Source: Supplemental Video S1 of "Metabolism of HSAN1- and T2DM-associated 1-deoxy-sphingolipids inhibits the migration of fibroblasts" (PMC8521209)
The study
The authors add sphingoid bases, either canonical (sphinganine, sphingosine) or atypical 1-deoxy forms, to cultured NIH-3T3 mouse fibroblasts and use a scratch assay as a simple model of wound healing.

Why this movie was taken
It is one of a set of live recordings comparing cells under different lipid treatments. The caption does not name the treatment; from the order in which the videos are cited, this is probably the vehicle (ethanol) control, but that is unsure. A confluent layer was treated with Mitomycin C for 2 h to block proliferation, then scratched with a pipette tip to leave a cell-free gap, rinsed and given fresh medium. Single panel, phase contrast, no fluorescent marker; the cell layers lie left and right of the gap. Images were taken every 30 min for 48 h at 6.4x magnification, which fits the 96 frames. No clock or scale bar is visible in the frames shown.

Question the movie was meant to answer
How do the cells at the gap edges behave over time, in position, shape and internal appearance, under this condition?

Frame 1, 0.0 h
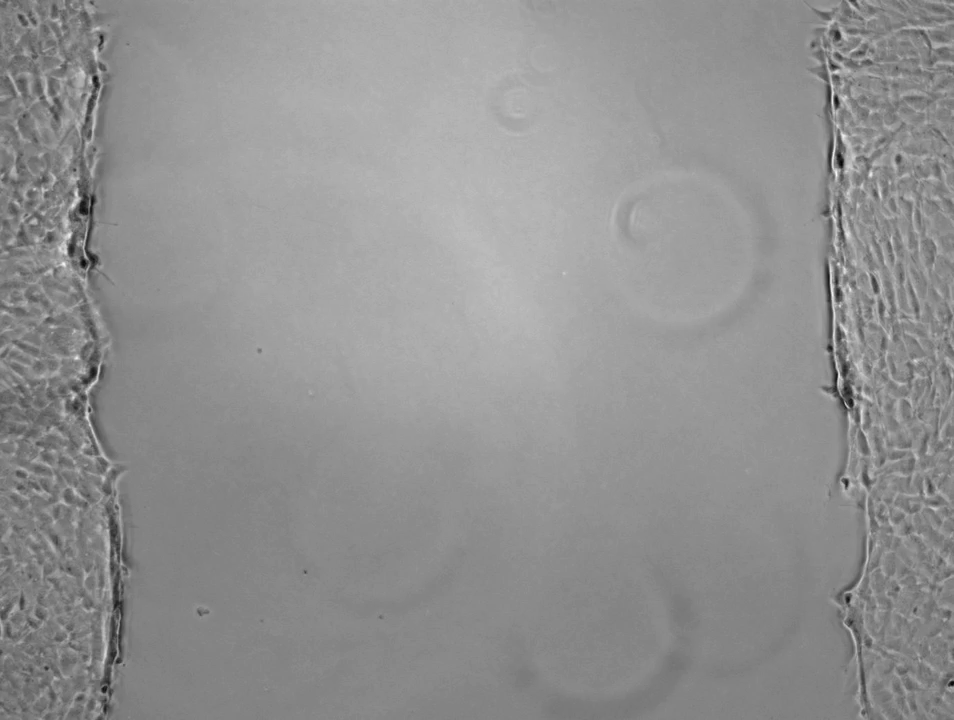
Two sheets of NIH-3T3 mouse fibroblasts face each other across bare substrate, freshly parted by the pipette tip. Behind the margins the cells are still packed at confluence, many elongated and locally aligned, as contact-inhibited fibroblasts usually are. The margin cells have only just lost neighbours on one side. Both borders are fairly straight, with thick, dark and bright rims, probably where torn or retracted cells and matrix have rolled up. A few short spikes project from them, either early protrusions or retraction fibres left by the scratch; one frame cannot tell which. No cell has entered the gap, and the close-up shows only bare substrate.

In fibroblasts generally, a free edge releases contact inhibition: Rac- and Cdc42-driven actin assembly extends lamellipodia and filopodia, new integrin adhesions grip the substrate, and actomyosin pulls the body and rear forward. Fibroblasts hold each other less tightly than epithelial cells, so they often advance as loose streams or singly.

Because Mitomycin C crosslinks DNA and blocks proliferation, closure should report mainly migration and spreading. The wider study asks whether sphingoid bases, canonical or lacking the C1 hydroxyl, alter that movement or the cells' shape and interior. This is probably the vehicle control, so it may set the baseline.

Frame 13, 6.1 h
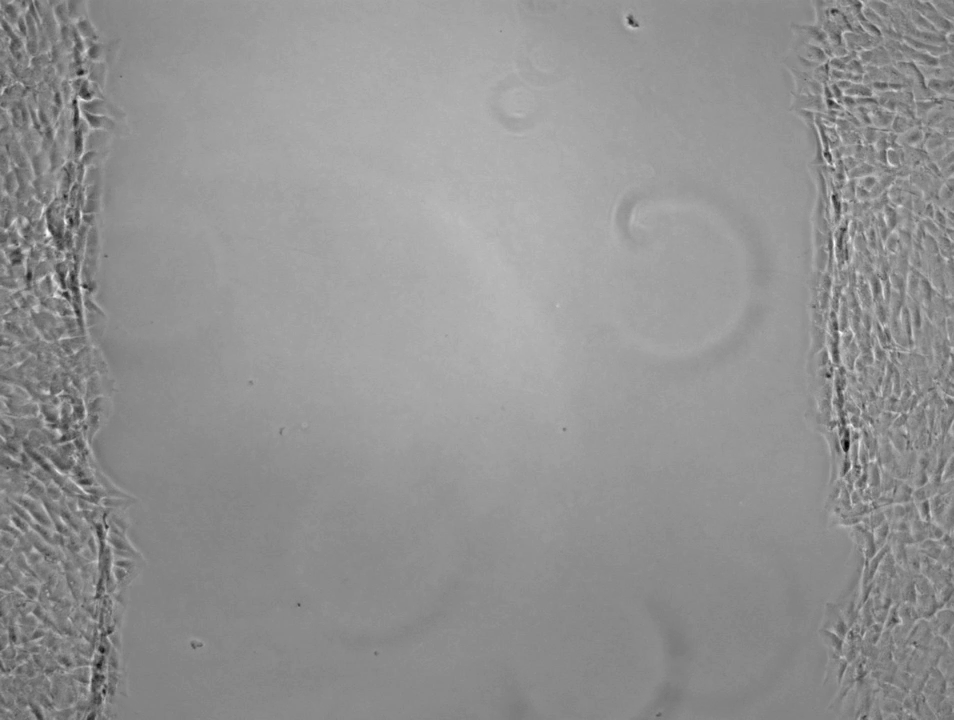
The margin fibroblasts have switched from recovering to spreading, but few if any have moved their bodies far. In the first two hours the thick rims relax and flatten, and thin lamellae appear first where the left margin carries little rim. From about 3 h they widen, and by 6 h pale skirts and pointed or fan-shaped fronts project from both margins. Each reaches only a fraction of a cell length or so, and the gap narrows by only a few percent once a slight drift of the field is allowed for.

The dark rim persists as a line now lying behind the new front, so cells are probably spreading beneath or through torn material that stays put. One of the early left-hand spikes fades by 2 h, as a retraction fibre would, while another persists and broadens.

This lag fits cells rebuilding polarity: Rac-driven actin pushes the front out and new adhesions must mature before myosin can haul the body forward. The sheets stay continuous, with no cell detached into the gap.

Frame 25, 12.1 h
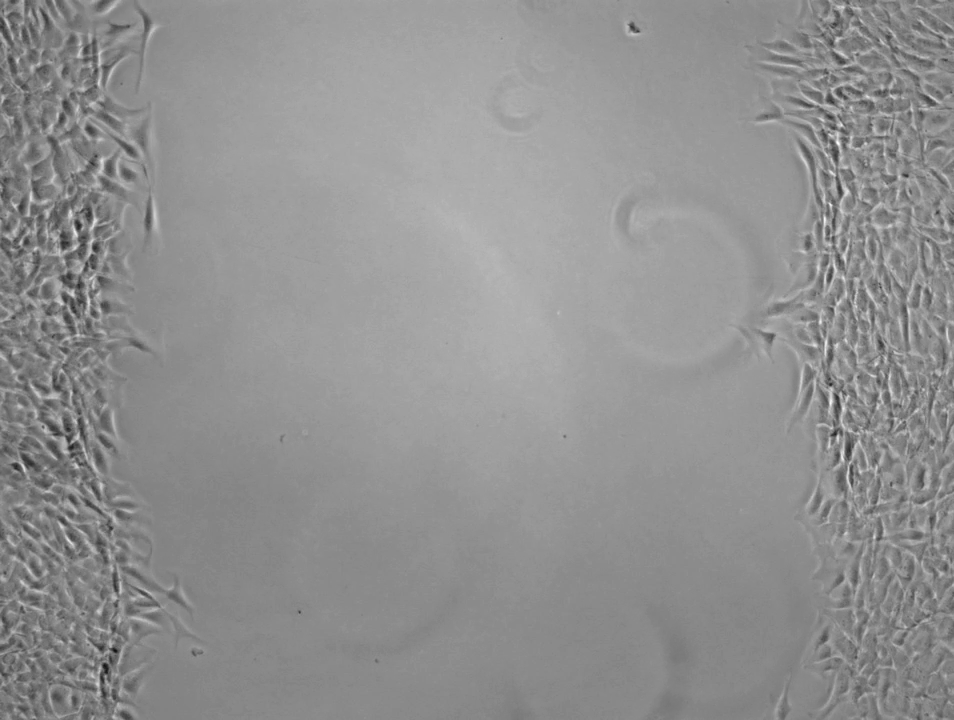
The margin fibroblasts have gone from spreading to crawling: bodies now follow the fronts, and the advance is led by scattered cells rather than a level sheet. A cell at the upper left margin pushes out by 7 h and neighbours follow. More leaders emerge on both sides from about 9 to 10 h, becoming spindle-shaped or triangular. At mid right margin one is nearly separate by 12 h, though a thin contact may remain. The average gap narrows by only about a tenth or less.

Probably matured adhesions now let myosin pull bodies forward, while weak junctions leave followers behind. Direction is poorly held: the upper left leader turns by 9 h and then stretches along the margin, perhaps pulled by neighbours or repolarising, so it adds little to closure.

The rim does not simply stay put, as I suggested: it breaks up along the upper left and thins on the right, so part of it was probably piled cells that respread. Cells behind the upper left margin look broader, consistent with relieved crowding.

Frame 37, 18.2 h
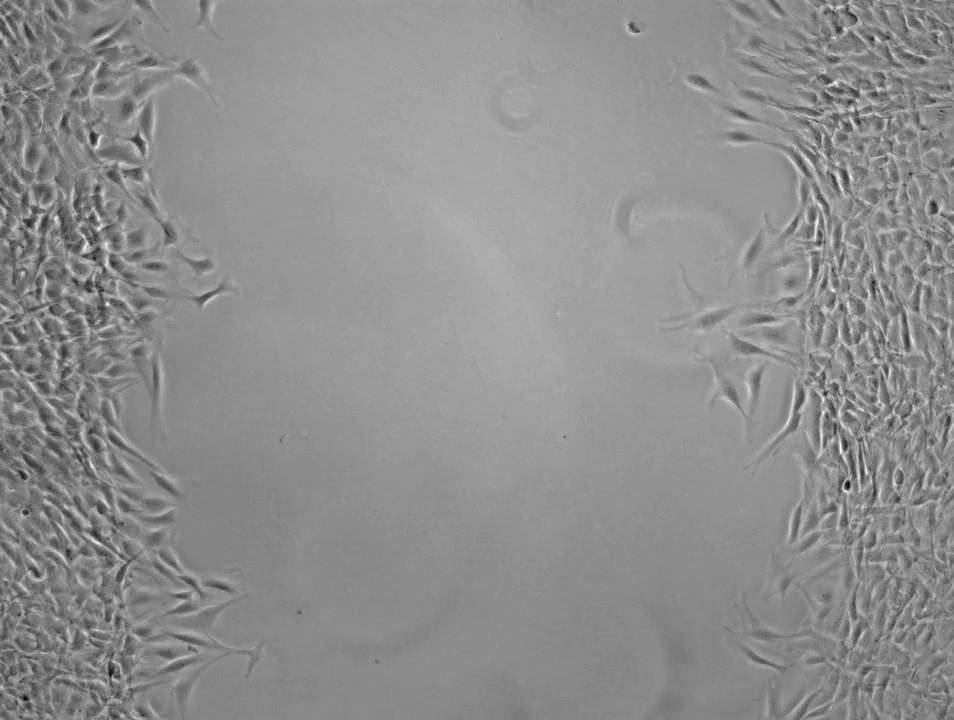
The margin fibroblasts now migrate persistently into the gap, as loose clusters and streams rather than a level front. At mid right several spread into a fan with long, branched processes, while at upper right spindle cells file outward. At lower left a leader stays tethered to followers by a thin tail. The foremost cells gain about a cell length or more, but the average gap narrows by only about another tenth.

Polarity can be redirected. One left-hand spindle cell crawls along the margin until about 14 h, then turns into the gap by 16 h. A cell below it pushes out and overtakes it. Yet the mid-left leader turns parallel to the border by 14 h and stays there. Contact inhibition probably steers cells toward free space, while pulling between neighbours holds others along the edge, as in the concave stretch at upper right.

Long tails suggest that rear adhesions release more slowly than the fronts advance. The lower-left rim has mostly dispersed, supporting respreading of piled cells.

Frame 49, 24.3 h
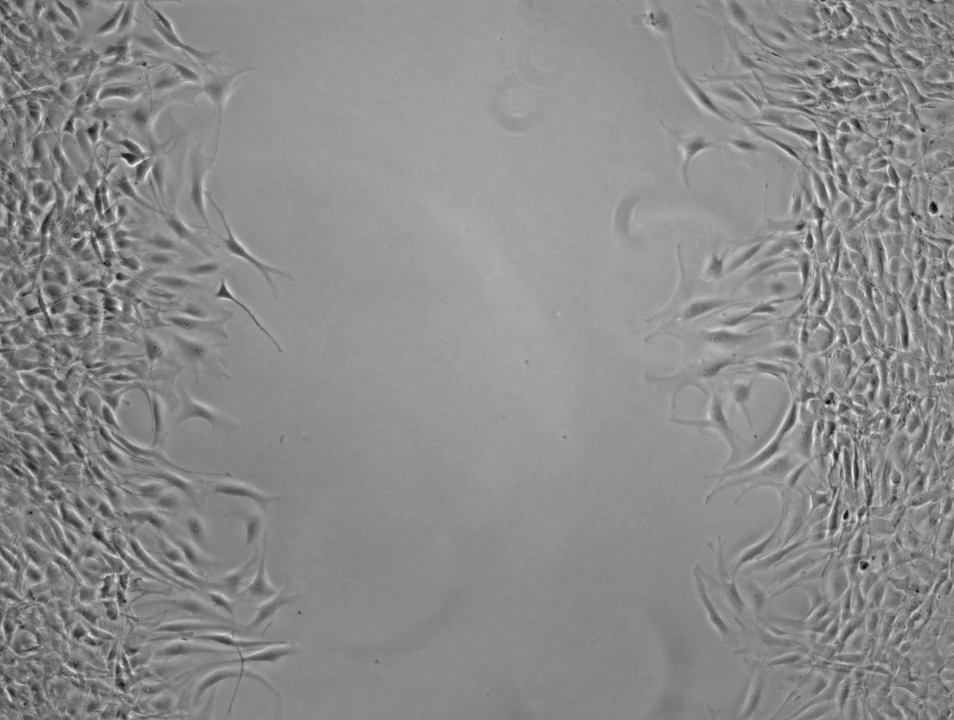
The margin fibroblasts now close the gap mostly by followers filling in between the leaders, and the average gap narrows by roughly another tenth or more. The foremost tips at mid right barely advance, while the left margin above the lower-left cluster gains about a cell length, as broad, flattened cells push outward.

Leadership turns over on the left. The cell that had overtaken its neighbour becomes triangular by 20 h, then holds its body nearly still while a thin process keeps lengthening. Its rear tail and upper arm meanwhile withdraw, and by 24 h no link to the sheet is visible. A tethering tail is therefore an unlikely brake; more probably the slender process grips too little substrate to pull, or adhesions under the body hold. The neighbour curls up at 19 to 20 h, respreads from 21 h, forks its front by 23 to 24 h and moves ahead.

At upper right, a cell nearly free by 21 h stays linked by a long tail and reaches a dark particle. The particle moves toward it from 23 h and lies on the cell by 24 h, so the cell probably pulls it in through adhesion and traction. On the right, cells spanning between protruding neighbours form concave arcs, suggesting tension along the edge.

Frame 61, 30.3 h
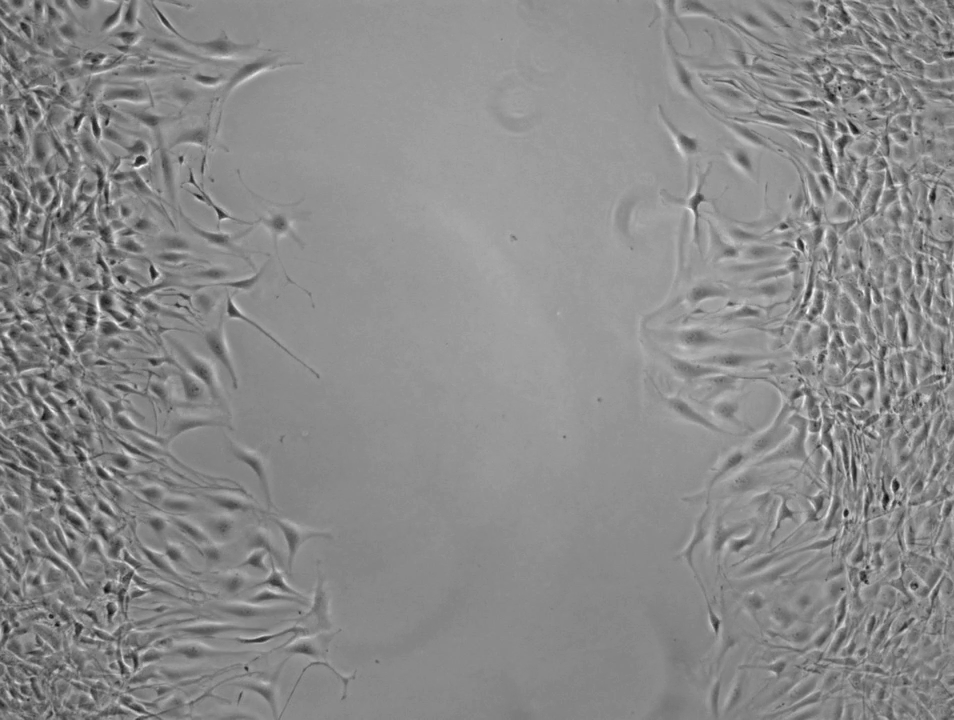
The margin fibroblasts keep closing the gap, by just under another tenth, but some now lose shape or polarity. On the left the lower stream lengthens and broad followers fill in beneath the triangular cell; at lower right followers fill a bay in the margin. The triangular cell's body creeps while its process lengthens, so protrusion still outruns translocation.

The left leader that respread earlier loses its trailing tail and keeps advancing at a similar pace to 30 h, veering off its earlier heading, although processes now radiate all round it. Several protrusions probably compete, which changes its direction before it costs it speed.

Above it, a broad, elongated cell draws in from 26 h to a small, dark body with beaded processes, and similar shrunken cells lie beside it by 30 h. Contraction, stress or early death after Mitomycin C could explain this; no body has visibly fragmented, and an earlier curled cell respread.

At mid right, neighbouring tips merge into a smooth-edged wedge that barely advances. A cell from its upper flank crosses the bay and by 30 h, now star-shaped, appears to touch the upper-right group, so some migration links neighbours rather than closing the gap. At upper right, the cell that had pulled in the dark particle carries it along and out of view by about 27 h.

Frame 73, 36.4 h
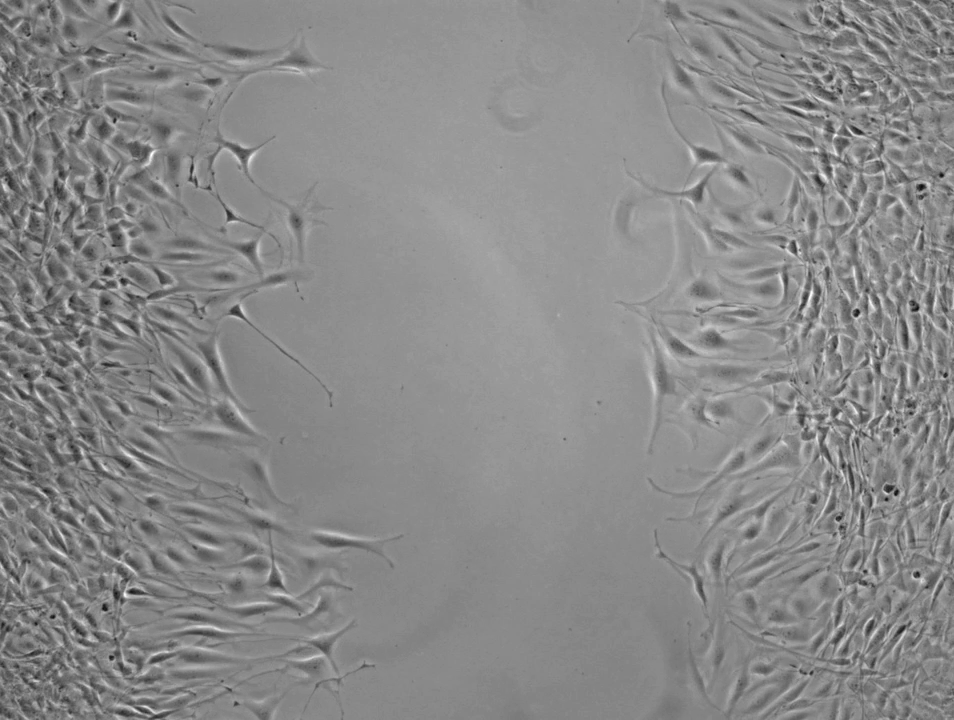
The margin fibroblasts narrow the gap by only about a twentieth of its starting width, less than in the previous six hours. About two thirds of the gain is on the left, where new leaders replace stalled ones. At lower left a leader polarises into a spindle with a forked front and gains about a cell length at its tip, leaving followers connected only loosely, if at all. Farther up, a broad follower steps out from 31 h and becomes three-armed.

Elsewhere protrusion is redistributed without travel. The star-shaped cell at upper right extends one long, branched process into the gap, but its body stays put with other arms still on its neighbours. At mid right the smooth wedge breaks up: its tip thins to a spike and its lower cell turns along the border. The radial left leader slows, withdraws its long beaded process by about 34 h, leaving specks behind, and elongates along the margin. The triangular cell's process lengthens further, yet its body hardly moves.

The shrunken cells do not respread. One strand beads at about 35 h into dark knots joined by fine threads, which draw together again by 36 h, so lasting contraction or injury is more likely than a brief retraction. More dark, rounded bodies dot the right sheet, possibly dying cells. Left-hand cells behind the margin look broader, as expected if a non-dividing sheet thins while feeding the gap.

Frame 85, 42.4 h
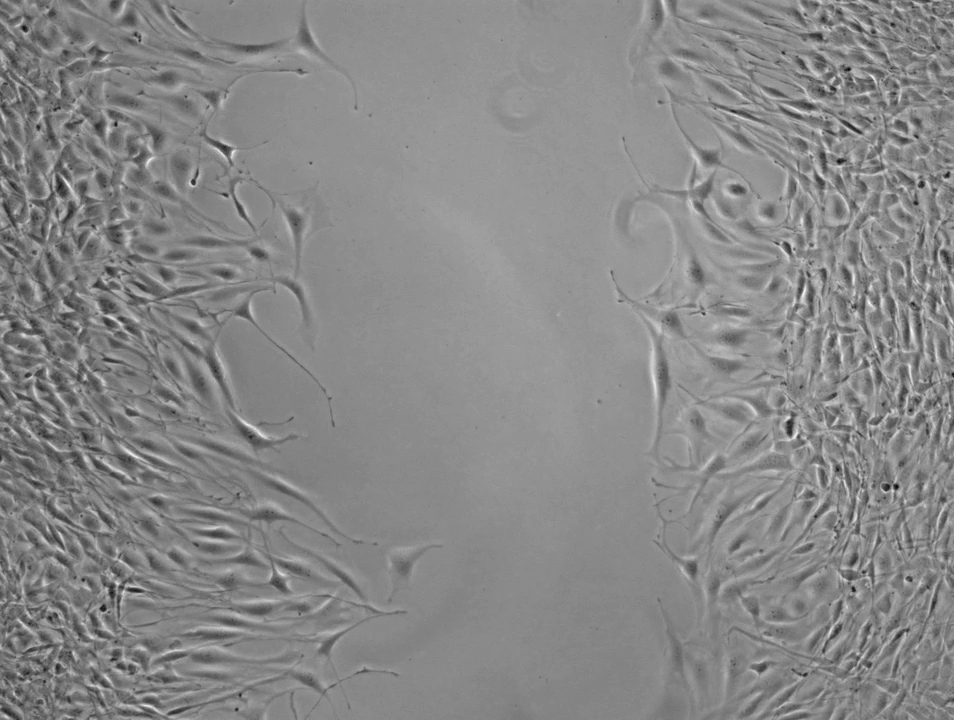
The margin fibroblasts keep closing the gap slowly, by about 4% of its starting width, mostly along the left margin. At lower left the forked leader sheds its thin tail between about 39 and 41 h. Its body then shortens into a compact, fan-fronted cell with no visible link to followers, the clearest single-cell escape so far. Rear adhesions probably gave way under myosin tension, letting the tail recoil. Followers behind it converge into a pointed stream and gain a cell length or less.

Elsewhere, protrusion produces little travel. The star-shaped cell at upper right keeps its body in place; the thick base of its front process thins by 42 h while the fine tip stays where it was, as if anchored. The mid-right edge cell stays stretched along the border, probably held by neighbours. The triangular cell on the left also barely moves.

The uppermost left leader extends a long process that bends along the gap edge. Below it, the three-armed cell draws in to a small, dark body by 40 h, consistent with contraction or injury; its body has not visibly fragmented, although strands between it and its neighbours bead and break.

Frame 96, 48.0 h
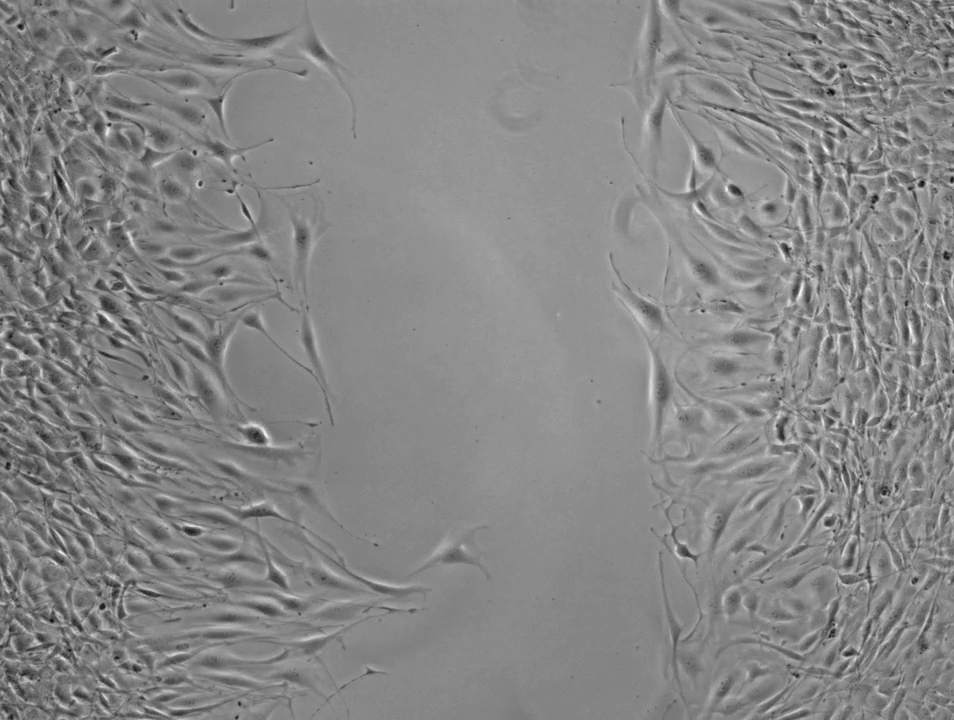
The margin fibroblasts end the recording still motile, but they narrow the gap by only another 3 to 4% and leave it open along its whole length. The escaped lower-left cell migrates most productively: it stretches into a spindle by about 44 h, its rear reaching back to the followers and perhaps touching them, then moves its body forward by roughly half its stretched length and fans out again by 48 h. This suggests repeated cycles of protrusion, pulling and slow rear release.

Elsewhere, movement mostly follows the edge. On the left, a spindle cell slides along the margin toward the triangular cell's process, which has stopped lengthening and looks taut. From about 46 h the spindle cell reaches the process and lies against its outer part, which bends to follow it, so the two probably touch and one cell uses the other as a guide. At upper right, a cell likewise turns and slides along the border as a spindle.

Below the triangular cell, a forked cell rounds up by 45.5 h without dividing; detachment, stress or early death could explain this. The three-armed cell that had drawn in at 40 h becomes a dark star and then partly respreads by 48 h, so its contraction is reversible. Beside it, a beaded remnant of the earlier shrunken group splits into separate pieces from 44 h and does not recover, so contraction ends differently in neighbouring cells.

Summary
Fibroblasts that lose neighbours re-polarise toward free substrate. Their fronts protrude, bodies follow, and loose contacts turn the sheet into streams and single leaders. In other fibroblasts, Rac-driven actin, integrin adhesions and myosin drive these steps; none is labelled here.

From 0 to 6 h, margin cells respread from the rolled rims and extended lamellae with little body movement, and the gap narrowed by only about 2%. By 12 h scattered leaders crawled out, and by 18 h they drew followers into clusters. Closure was fastest between 12 and 24 h, at about 2% of the starting gap per hour, as leaders and then followers advanced. It slowed from about 24 h and ran below 1% per hour after 30 h, while leaders stalled, turned or were replaced. Some margin cells lay along the edge, some contracted or rounded, and one lower-left cell escaped and reached furthest into the gap. At 48 h the gap was still open, at roughly 45% of its starting area. With Mitomycin C present and no clear division seen at the margins, migration and spreading probably account for most of the closure.

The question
Partly answered. Position and shape are clear: edge cells advance unevenly after a lag (0.0 to 12.1 h), form branched leaders and streams (24.3 h), then slow without closing the gap (30.3 to 48.0 h). Compact margin cells become spindle-shaped, triangular or fan-fronted, and followers broaden.

Internal appearance is less certain. Spread cells show a darker central body, probably nucleus and thick cytoplasm, often with dark dots that may be nucleoli. No obvious large vacuoles appear in the gap, but small vesicles would be missed at this magnification. In four other recordings of the set, whose treatments are not named here, the gap stays more open, at about half to nearly all of its starting area, and in several of them rounded cells, some ring-like, are far more numerous. This fits a vehicle control here but does not prove it, and single movies cannot show a lipid effect.

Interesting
1. The triangular left cell barely moves its body from about 20 h while its process lengthens until about 42 h, even though its rear tail withdraws by 24 h. Protrusion can outrun translocation, perhaps because the slender process grips too little substrate or adhesions under the body hold. The observation is firm, the cause a guess. Paxillin imaging with traction force microscopy, or local laser cutting of the process, would test it.

2. Margin cells form concave arcs between protruding neighbours and later lie along the edge (24.3 to 48.0 h), which could limit closure. Edge tension or contact guidance could explain this; I am moderately sure of the pattern, less of the force. Laser cutting an arc and measuring recoil, or mild myosin inhibition, would separate them.

3. Upper-left cells contract with different outcomes. Those that shrink to dark bodies with beaded processes from 26 h do not respread, and one remnant splits into pieces from 44 h; a three-armed neighbour that draws in at 40 h partly respreads by 48 h. This could be reversible contraction, stress or early death, possibly from Mitomycin C. Cause is very uncertain. Annexin V and caspase reporters, with and without the drug, would help.

